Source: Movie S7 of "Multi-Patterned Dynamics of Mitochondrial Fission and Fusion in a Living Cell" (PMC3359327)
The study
The authors film mitochondria in living HeLa cells and mouse embryonic fibroblasts (MEFs), follow individual mitochondria across the cell, and count fission and fusion events. They compare untreated cells with cells given an uncoupler (CCCP) or a microtubule-depolymerising drug (nocodazole), and with MEFs lacking mitofusin proteins.

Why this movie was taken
It is the double-knockout case, MEFs lacking both Mfn1 and Mfn2, to be compared with wild-type and Mfn1-only knockout MEFs. Mitochondria were stained with MitoTracker CMX-ROS and imaged on a two-photon laser scanning microscope at 37°C and 5% CO2. This is a single focal plane; the frames look thresholded to black and white, with mitochondria white. Red or green arrowheads mark an impending fusion or fission event (probably red fusion, green fission, from the caption's word order). Frames in the study were 15–20 s apart; the exact interval here is not given and no clock is printed. Scale bar 5 µm.

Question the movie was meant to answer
What do mitochondria look like, and how do they move, divide and join over time, when both mitofusins are missing?

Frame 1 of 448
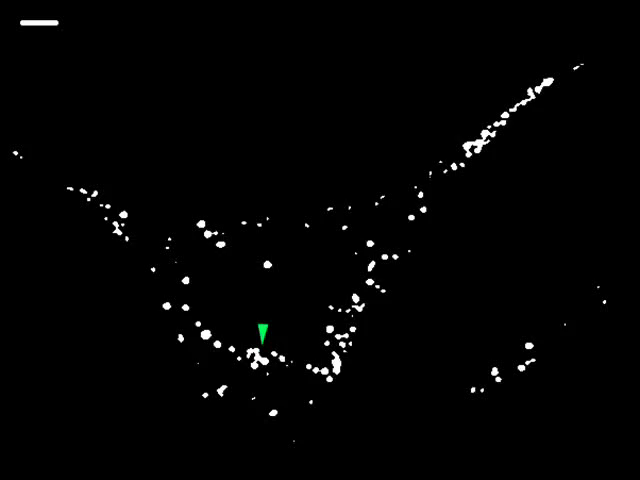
Mitochondria in a fibroblast normally form a network of tubules, set by a balance between fission, where Drp1 constricts and cuts them, and fusion. Mfn1 and Mfn2 are outer-membrane GTPases that tether neighbouring mitochondria and merge their outer membranes, after which OPA1 joins the inner ones. Motors carry mitochondria along microtubules, which also brings potential partners together. With both mitofusins deleted, fission should run largely unopposed, so the movie asks whether these mitochondria still move, divide, or join at all.

The cell already shows the expected imbalance: its mitochondria are mostly separate spheres and short pieces, from under half a micrometre to just over a micrometre across, with no long tubules. They ring a largely empty central area, probably the nucleus, and line up in single file along tapering processes, probably following microtubule bundles. A separate group to one side may belong to a neighbouring cell. CMX-ROS uptake depends on membrane potential, so the stained fragments were probably energised when loaded, though thresholding hides differences between them.

The arrowhead marks a branched cluster below the presumed nucleus, where the authors probably anticipate fission. In a thresholded single plane, touching mitochondria look continuous, so this cluster could be one organelle or several pressed together.

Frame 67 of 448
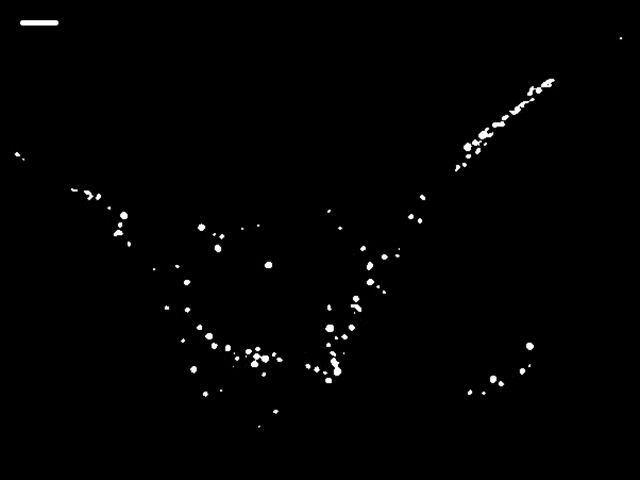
The mitochondria stay fragmented and mostly hold their places. The large sphere over the presumed nucleus and the files along the processes shift by well under a micrometre, so most are probably docked or only jiggling, with little long-range transport along microtubules.

The marked cluster changes most. It first comes apart into a curved piece, a short rod and a sphere. They stay apart when outlines across the cell swell again at the next time point, so this is a real parting, either Drp1-driven fission or pressed-together mitochondria separating. The fusion marker then appears, and by the end the short rod and the sphere beneath it are joined in one three-lobed outline, even though outlines elsewhere are shrinking. The necks are still thin, so the three could be in contact without merged membranes. In other work, cells without both mitofusins show essentially no outer-membrane fusion, which favours contact, but fusion is not excluded here. Near the upper edge of the nucleus, two bodies appear bridged for one time point, then the bridge and one partner drop from view, so no division is shown there.

Small mitochondria drop out and return across the cell, so the lower count now probably reflects focus or threshold, not loss.

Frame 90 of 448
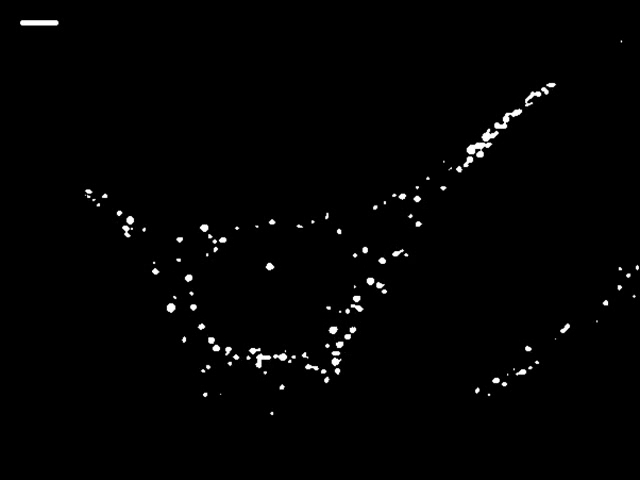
The mitochondria remain fragmented spheres and short pieces, with no network being rebuilt, as expected if fission is not being answered by stable fusion. Most stay near their former positions, but more displacement is evident than before: those that can be followed move about 0.4 µm, roughly double the earlier steps. The sphere over the presumed nucleus moves only about 0.25 µm, while a group in the left process shifts about 1 µm toward the cell body, which could be slow transport or movement of the process itself.

Below the nucleus, the body that joined under the fusion marker persists. Its thin necks have thickened into a continuous angular outline of nearly the same total area, so this join is lasting longer than a brief touch. Fusion would look like this, but so would mitochondria pressed more tightly together, and no signal here reports membrane or matrix mixing. At the lower right of the nucleus a joined chain has become distinct pieces, by fission or by touching spheres parting.

Many small mitochondria have reappeared along the upper nuclear edge and in the neighbouring group, and a tiny spot left of the nucleus is now a large sphere. This supports the earlier reading that the low count came from focus or threshold rather than loss.

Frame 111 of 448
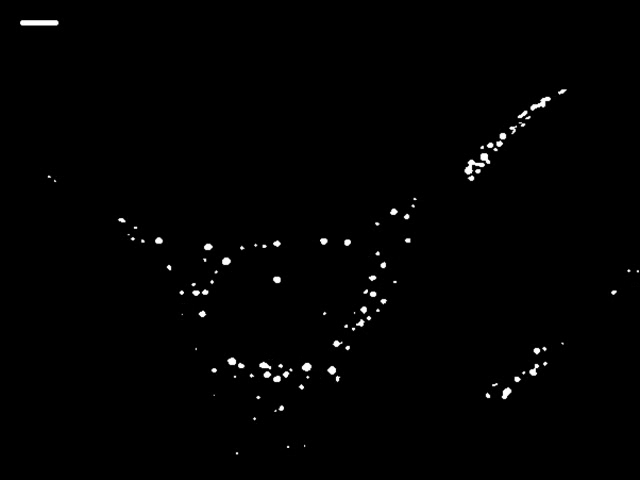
The mitochondria remain fragmented, but their arrangement changes abruptly, in one jump between consecutive time points rather than by gradual movement. The sphere over the presumed nucleus is about 2 µm from its former place, against at most about 0.25 µm in earlier steps. Only about a fifth of the mitochondria have an obvious counterpart nearby, and no single shift of the whole field lines the rest up. Sample drift alone therefore cannot explain it. A longer unrecorded interval, refocusing to another level, or a change in cell shape could each contribute; motor-driven transport cannot be read from this step.

The angular group below the nucleus is no longer present as such, and distinct round bodies lie in its region. Because individual mitochondria cannot be followed across the jump, this does not show whether the joined body divided, parted, or left focus, so it neither supports nor weakens fusion. In the right-hand process the file now has breaks, with its inner end still clumped, and a gap separates it from the cell body. Two larger spheres sit on the upper nuclear edge where small pieces lay; a different focal level could explain them without fusion.

What survives the jump is the form: separate spheres and short pieces, with no tubules.

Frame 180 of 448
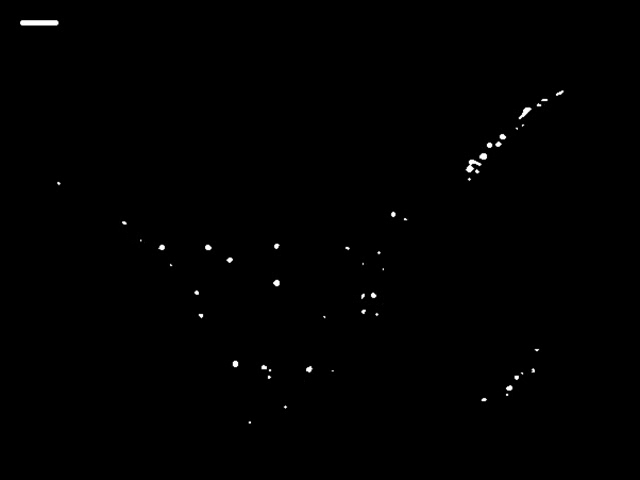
The mitochondria stay fragmented and nearly immobile, while fewer and fewer remain detectable. The sphere over the presumed nucleus shifts only about 0.4 µm, and most other large spheres keep their places, so motors are producing little net transport here.

The decline is progressive: small bodies drop out first, and many remaining spheres shrink in place, in the neighbouring group as well as in this cell. A shared cause such as bleaching or focal drift under a fixed threshold is more likely than mitochondria being destroyed one by one. Falling membrane potential could contribute, but CMX-ROS binds covalently to protein thiols and is retained after potential is lost (PMC11083894), so its loss is a poor measure of that.

Below the nucleus, a joined pair separates as its outlines shrink, so this cannot be counted as fission. In the right-hand process, a rod already present at the start runs against the general fading: it lengthens from about 1.6 to 2.1 µm and thickens, while small bodies beside it disappear. It could have joined a neighbour, overlapped it or come into focus; fusion is not shown.

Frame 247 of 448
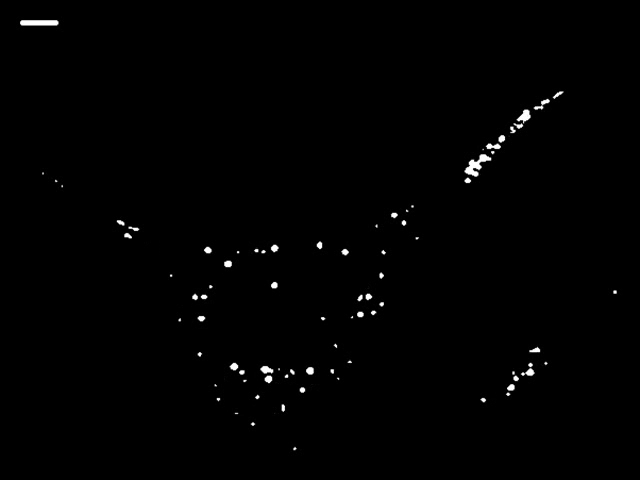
The mitochondria were still there: most of the missing ones return early in this interval, near their former positions, around the nucleus and in the neighbouring group alike. Such a quick, shared recovery points to focus or detection threshold, and means the bleaching I suggested earlier cannot be the main cause of the decline.

The recovered population is still spheres and short pieces, with no network. The sphere over the presumed nucleus shifts only about 0.4 µm, so the organelles remain largely docked or jiggling.

To the right of the nucleus, two spheres draw closer, from about 1.8 to 1.4 µm between centres, then the upper one disappears as the lower grows by about half in area, while the bodies just around it hold steady or shrink. That is what a fusion would look like, and it is one of the better candidates so far. It is not proof: the joining itself is not caught, and other mitochondria are vanishing from this plane at the same time, so the upper sphere may simply have left focus. A large sphere at the base of the left process also disappears late, by defocus or transport. In the right process, the elongated body becomes lumpy and the inner clump swells, then shows gaps again, which fits crowded, separate mitochondria better than a fused tubule.

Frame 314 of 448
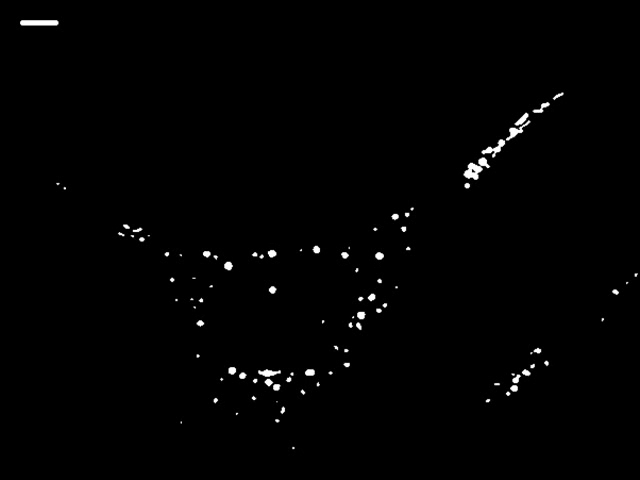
The mitochondria again thin out and come back without remodelling: the count falls by the middle of the interval, then recovers in this cell and the neighbouring group near former positions. This strengthens the focus or threshold reading. They remain spheres and short pieces.

Motion is still slow. The sphere over the nucleus, its upper-edge neighbours and the left-process group shift roughly 0.5-1 µm in a similar direction, while the spheres right of the nucleus barely move. This suggests gentle cell-shape change or cytoplasmic flow more than uniform drift or motor runs.

A small body at the upper right of the nucleus enlarges steadily even while others shrink. No partner visibly merges with it, so it probably moves into focus or swells. Below the nucleus, one body extends to about 3 µm, but neighbouring outlines enlarge too, so touching spheres could explain it without fusion. In the right process, the lumpy body thins into pieces, then a straight bar about 2 µm long appears, probably mitochondria realigning along the process axis.

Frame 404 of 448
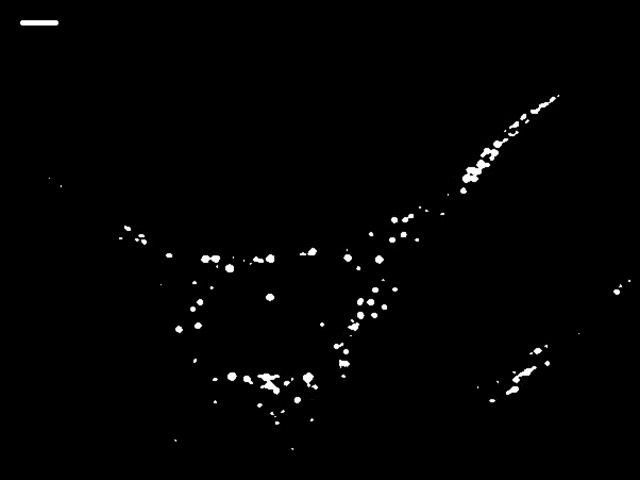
The mitochondria keep meeting without blending into tubules, as expected when outer-membrane fusion is missing. Left of the upper nuclear edge, a small spot beside a sphere enlarges into a second sphere, probably by coming into focus. The pair then stays about 1.4 µm apart, centre to centre; by the end a thin bridge links their outlines, but they have not drawn together and each stays round, so this shows close neighbours and not a merger. Below the nucleus, the 3 µm body persists while two spheres beneath it join in outline; by the end, both tiers connect in a branched, waisted cluster. Persistence makes fusion harder to exclude there, but crowded, touching spheres remain likelier.

Elsewhere contacts reverse: a clump at the lower right of the nucleus forms, loosens and partly re-forms. In the right process, the straight bar is replaced by beads and the inner clump spreads along the process, supporting alignment rather than a fused tubule.

The sphere over the nucleus and those below it shift about 1 µm in the same direction, while the neighbouring group barely moves. This argues against stage drift and for this cell changing shape, carrying its mitochondria along. Many small bodies reappear early, probably through focus or threshold again.

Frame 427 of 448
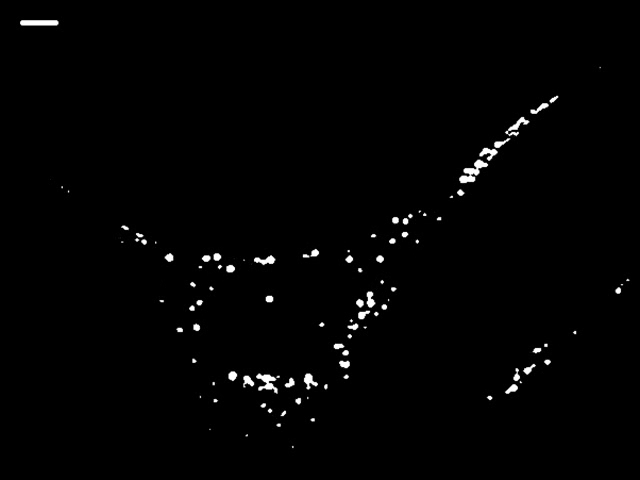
The mitochondria keep trading contacts. The two spheres left of the upper nuclear edge lose the thin bridge between their outlines and remain about 1.4 µm apart, the same spacing as before, so that link was a passing contact or an outline flicker, not a fusion followed by fission. To the right of the nucleus, one sphere moves about 0.9 µm to a neighbour and joins it by a narrow waist, well beyond the shift of most mitochondria in this single time step, so active transport is possible there. Along the upper nuclear edge, a short piece and a sphere now form a lumpy chain. Neither blends into a smooth tubule, so fusion is not shown.

The branched cluster below the nucleus persists but becomes more lobed, and bodies beside it also enlarge or gain bumps, so crowding and a focus or threshold change probably contribute. In the neighbouring group, an elongated body becomes separate pieces, which could be fission or aligned fragments parting.

The sphere over the nucleus shifts about 0.25 µm. The interval holds only one time step, so this matches its earlier pace of about 0.1-0.35 µm per step: the slow drift of the cell's contents continues.

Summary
A mitochondrial network depends on fission being answered by fusion, which needs Mfn1 or Mfn2 to tether and merge outer membranes. Without either, this fibroblast keeps its mitochondria as spheres and short pieces from frame 1 to the end, and no tubular network forms. The file holds 20 distinct images, each repeated; at the study's usual 15-20 s spacing that would be only about 5-6 min, if no time was skipped.

The marked cluster below the presumed nucleus parts after frame 1. Under the fusion marker, two of its pieces then join by frame 67 and stay joined at 90. Between 90 and 111 the whole arrangement changes in one jump, so their fate is lost. Detectable mitochondria dwindle to a low at frame 180, then return near their former positions by 247, so focus or threshold probably explains most of the loss. Contacts continue to form and part, while a lobed cluster below the nucleus persists.

The sphere over the nucleus ends about 4.5 µm from its start. About 2 µm of its travel falls in that single jump; elsewhere it creeps at most about 0.35 µm per step. Cell-shape change probably carries most mitochondria, with little motor-driven transport evident.

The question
The movie answers this partly. It is clear on form. Here about 14% of the stained area lies in bodies longer than 3 µm, against about 37% in the study's Mfn1-only knockout movie and 79% in its wild-type movie, which shows long tubules. These are single cells, and touching mitochondria inflate all three figures, but the order fits a graded loss of fusion. On movement, mitochondria mostly jiggle or creep together; I saw no convincing long runs, although 20 time points and dropouts could hide brief ones.

Division and joining remain unresolved. The parting after frame 1 persists when outlines swell again, so it is real separation, but fission or release of pressed-together bodies would look alike. The best fusion candidates are the marked join (67 to 90), the sphere that grows as its neighbour vanishes (to 247), and the persistent cluster (314 to 427). A thresholded single plane cannot tell any of them from contact or focus. The authors mark one fission and one fusion here, both in the first three images. Their control movies carry marks at perfectly regular intervals, so the marks look like chosen examples, not a count from which to compare rates.

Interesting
First, one sphere sits over the presumed nucleus throughout, keeping nearly the same distance from the upper nuclear edge while the lower edge comes about 1.5-2 µm closer. It may be tethered to the nucleus or held in a fold of its envelope. Confidence is low, because its identity across the jump is inferred; three-dimensional imaging with a nuclear-envelope marker, then microtubule or actin disruption, would test this.

Second, mitochondria stay crowded in the right-hand process and remain best detected at frame 180, when the rest have thinned. They may be docked there, more strongly stained, or simply at a different height. The crowding is clear, its cause uncertain. Z-stacks with TMRM and a tubulin label would separate these.

Third, large spheres coexist with tiny fragments. Without content mixing, individual mitochondria could diverge in volume, DNA or potential. In other double-mitofusin-null fibroblasts, mtDNA nucleoids are fewer and cluster in a subset of enlarged fragments (PMC6553695). Confidence is moderate for true size differences, low for the cause. Unthresholded stacks with nucleoid and TMRM labels, plus mitofusin re-expression and photoactivatable matrix GFP to detect mixing, would test it.

